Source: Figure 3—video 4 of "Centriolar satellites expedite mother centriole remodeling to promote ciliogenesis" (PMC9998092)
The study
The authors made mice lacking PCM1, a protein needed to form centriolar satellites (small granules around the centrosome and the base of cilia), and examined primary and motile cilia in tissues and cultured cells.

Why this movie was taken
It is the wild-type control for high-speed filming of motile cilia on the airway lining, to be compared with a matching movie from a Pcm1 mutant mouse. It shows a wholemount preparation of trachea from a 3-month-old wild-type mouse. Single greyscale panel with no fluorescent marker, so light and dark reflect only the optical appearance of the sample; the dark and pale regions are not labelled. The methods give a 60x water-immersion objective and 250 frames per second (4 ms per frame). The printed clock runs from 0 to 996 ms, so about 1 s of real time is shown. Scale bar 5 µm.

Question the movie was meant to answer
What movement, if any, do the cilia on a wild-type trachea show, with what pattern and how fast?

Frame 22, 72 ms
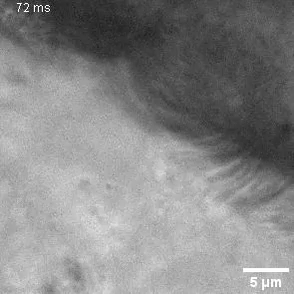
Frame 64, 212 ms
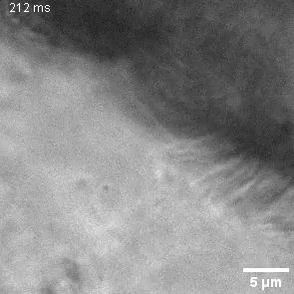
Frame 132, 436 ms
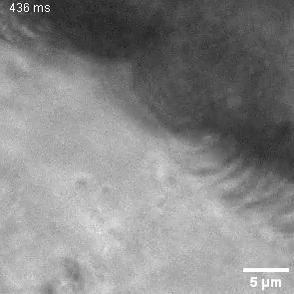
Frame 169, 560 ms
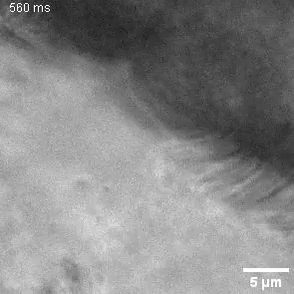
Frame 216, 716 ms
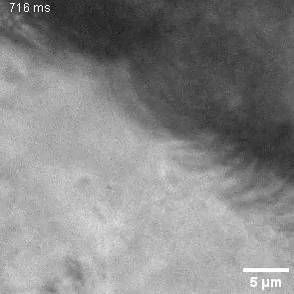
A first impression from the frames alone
Adjoining ciliary groups run at different rates and slip past each other at a nearly even pace. In the frames the tuft's streaks recur every 64 ms (about 15.6 Hz), while the main group's lean recurs every 70 ms (about 14 Hz). The two nearly coincide at 68-72 and 704 ms, but the tuft leads by about 24 ms at 964 ms. The gain is about 6-7 ms per beat both before and after 704 ms, so the slip looks even within the 4 ms clock step. In general, coupled oscillators close to locking linger at a preferred phase. Even drift therefore suggests weak coupling across this boundary (inference), although the main group keeps a repeatable phase order within itself. The boundary may lie between two cells, or the tuft may sit at another depth.

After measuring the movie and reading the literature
Neighbouring airway cilia groups beat out of step
In one second of film of one normal mouse windpipe, one tuft of cilia beat about 10% faster than the cilia seen beside it and gained roughly one and a half beats on them, without locking and not at a perfectly steady pace.

Airway cilia sweep mucus in waves, so how far neighbouring groups keep step matters for flow. Tests that would decide the cause cannot be run on this film: there is no focal series, no cell-border marker, no viscosity change and only one second of recording. What follows rests on one tuft and one main group in one wild-type movie.

The two rates are real. With repeated frames removed, the tuft beats at 15.7 Hz and the main group at 14.25 Hz, each with harmonics and its own map. Mean intervals of 63.7 and 70.3 ms give a gain of 6.5 ms per beat, as the first reader saw. Tracking both phases, the tuft gains about 1.5 beats in a second on 3 of 3 parts of the main group, while those parts drift only 0.03-0.06 beats against each other. The groups did not lock in this record.

The pace is less even than described: about 1.2, 1.8 and 1.4 slips per second in successive thirds. In a simple coupled-oscillator model the modulation is 0.26-0.30 of the rate difference, against at most 0.09 in 20 constant-rate simulations; a whole-band fit gave only 0.14. The first reader's inference from even drift to weak coupling therefore loses its premise. Coupling short of locking could cause the unevenness, and the two groups' deviations tend to be opposite. But slow wander of each group's own rate explains it at least as well: the record holds 1.4 slip cycles, one expected sideband is missing, and an unrelated group at the left edge also wanders.

Whether the groups are neighbours is open. Of 2,139 pixels carrying the fast beat, 1,739 also carry the slow one, and mixed frequencies appear, as expected if one layer lies over another.

Nearby patches at different rates appear in 3 of 4 other movies opened, by hand-picked regions; slip was not timed there. The source plots the spread of tracheal frequencies per cell and, in the parts read, gives no phase relation. Zebrafish work already ties frequency patches to cells and shows they limit synchronization; Volvox pairs with 8% detuning drift almost linearly when coupling is negligible. What remains new is small: one timed, unlocked pair in mouse trachea. Tens of seconds of film with a focal series would show whether the slip rate depends on phase difference.

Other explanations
1. Two layers at different depths, superposed and not true neighbours. For: overlap of the maps; f1+f2 and 2f1+f2 stand about 5-6 times above neighbouring frequencies, as optical overlap can produce. Against: nothing decisive. About 45%. The two rates survive, but nothing could then be said about coupling across a boundary.

2. Coupling below locking modulates the slip once per slip cycle. For: modulation above the constant-rate null; deviations of tuft and main group are negatively correlated (-0.28 to -0.68), and the best modulation rate is 1.3-1.5 Hz. Against: only about 1.4 slip cycles; slow wander in a detrended 1 s record also looks like about 1.4 Hz; the joint fit halves the size; the sideband expected at 2f2-f1 is absent, 0.0036 vs 0.0046 at neighbouring frequencies; the opposite-phase relation is loose (77-106 vs -29 to -57 degrees); the left-edge group shows a similar 1.2 Hz wander, though tracked poorly. About 25%.

3. Spontaneous wander of each group's own rate. For: interval scatter is only about 1.5-1.7%, and it needs no interaction. Against: nothing decisive. About 65%. Rivals 1-3 are not mutually exclusive.

4. Repeated frames, timing error or shake. Against: repeats removed; a timing error would shift both phases together, but they tend to deviate oppositely. Under 3%.

5. One group with changing amplitude, splitting one line. Against: the second line has its own location and harmonics of 15.7 Hz. About 5%.

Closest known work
Nearest: PMC9940908 (opened passages). Zebrafish nose cilia form frequency patches that correspond better to individual cells than to the rest of the carpet; frequency heterogeneity limits synchronization to local domains. Same: nearby patches at their own rates. Differs: fish tissue, many patches and cell labels there. Left as new here: one pair in mouse trachea with a measured time course of slip.

PMC4113993 (opened passages): two Volvox cells 8.2% apart in rate drift almost linearly when far apart, show synchrony broken by slips at intermediate spacing, and lock when close. Same: similar detuning, unlocked drift. Differs: isolated cells at controlled distance, long records.

PMC3973360 (opened passages): locking, slips and drifts between two flagella of one Chlamydomonas.

PMC6467870 (opened passages): human airway cultures do not beat uniformly; coordination length measured.

PMC5799192 (opened passages): human bronchial cultures, 18.3 +/- 3.2 Hz, with a frequency map.

PMC8827335 (opened passages): interspecies airway metachrony; no matching slip passage.

Seen only as search openings: PMC11444503, PMC11870595.

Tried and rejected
Repeated frames as cause: removed, both rates remain. Noise lines: 0 of 4 dummy frequencies give any area. Failure of the method to see locking: the same tracker shows 3 of 3 main-group pairs nearly locked and recovers simulated coupling. Strict evenness: rejected against 20 of 20 constant-rate simulations, though these contain no natural rate wander. Unevenness as contamination by the tuft: the lower far-right region, fitted with one frequency, shows the same deviation (correlation 0.98). Mixed frequencies as proof of interaction: not accepted, since optical overlap gives them too.

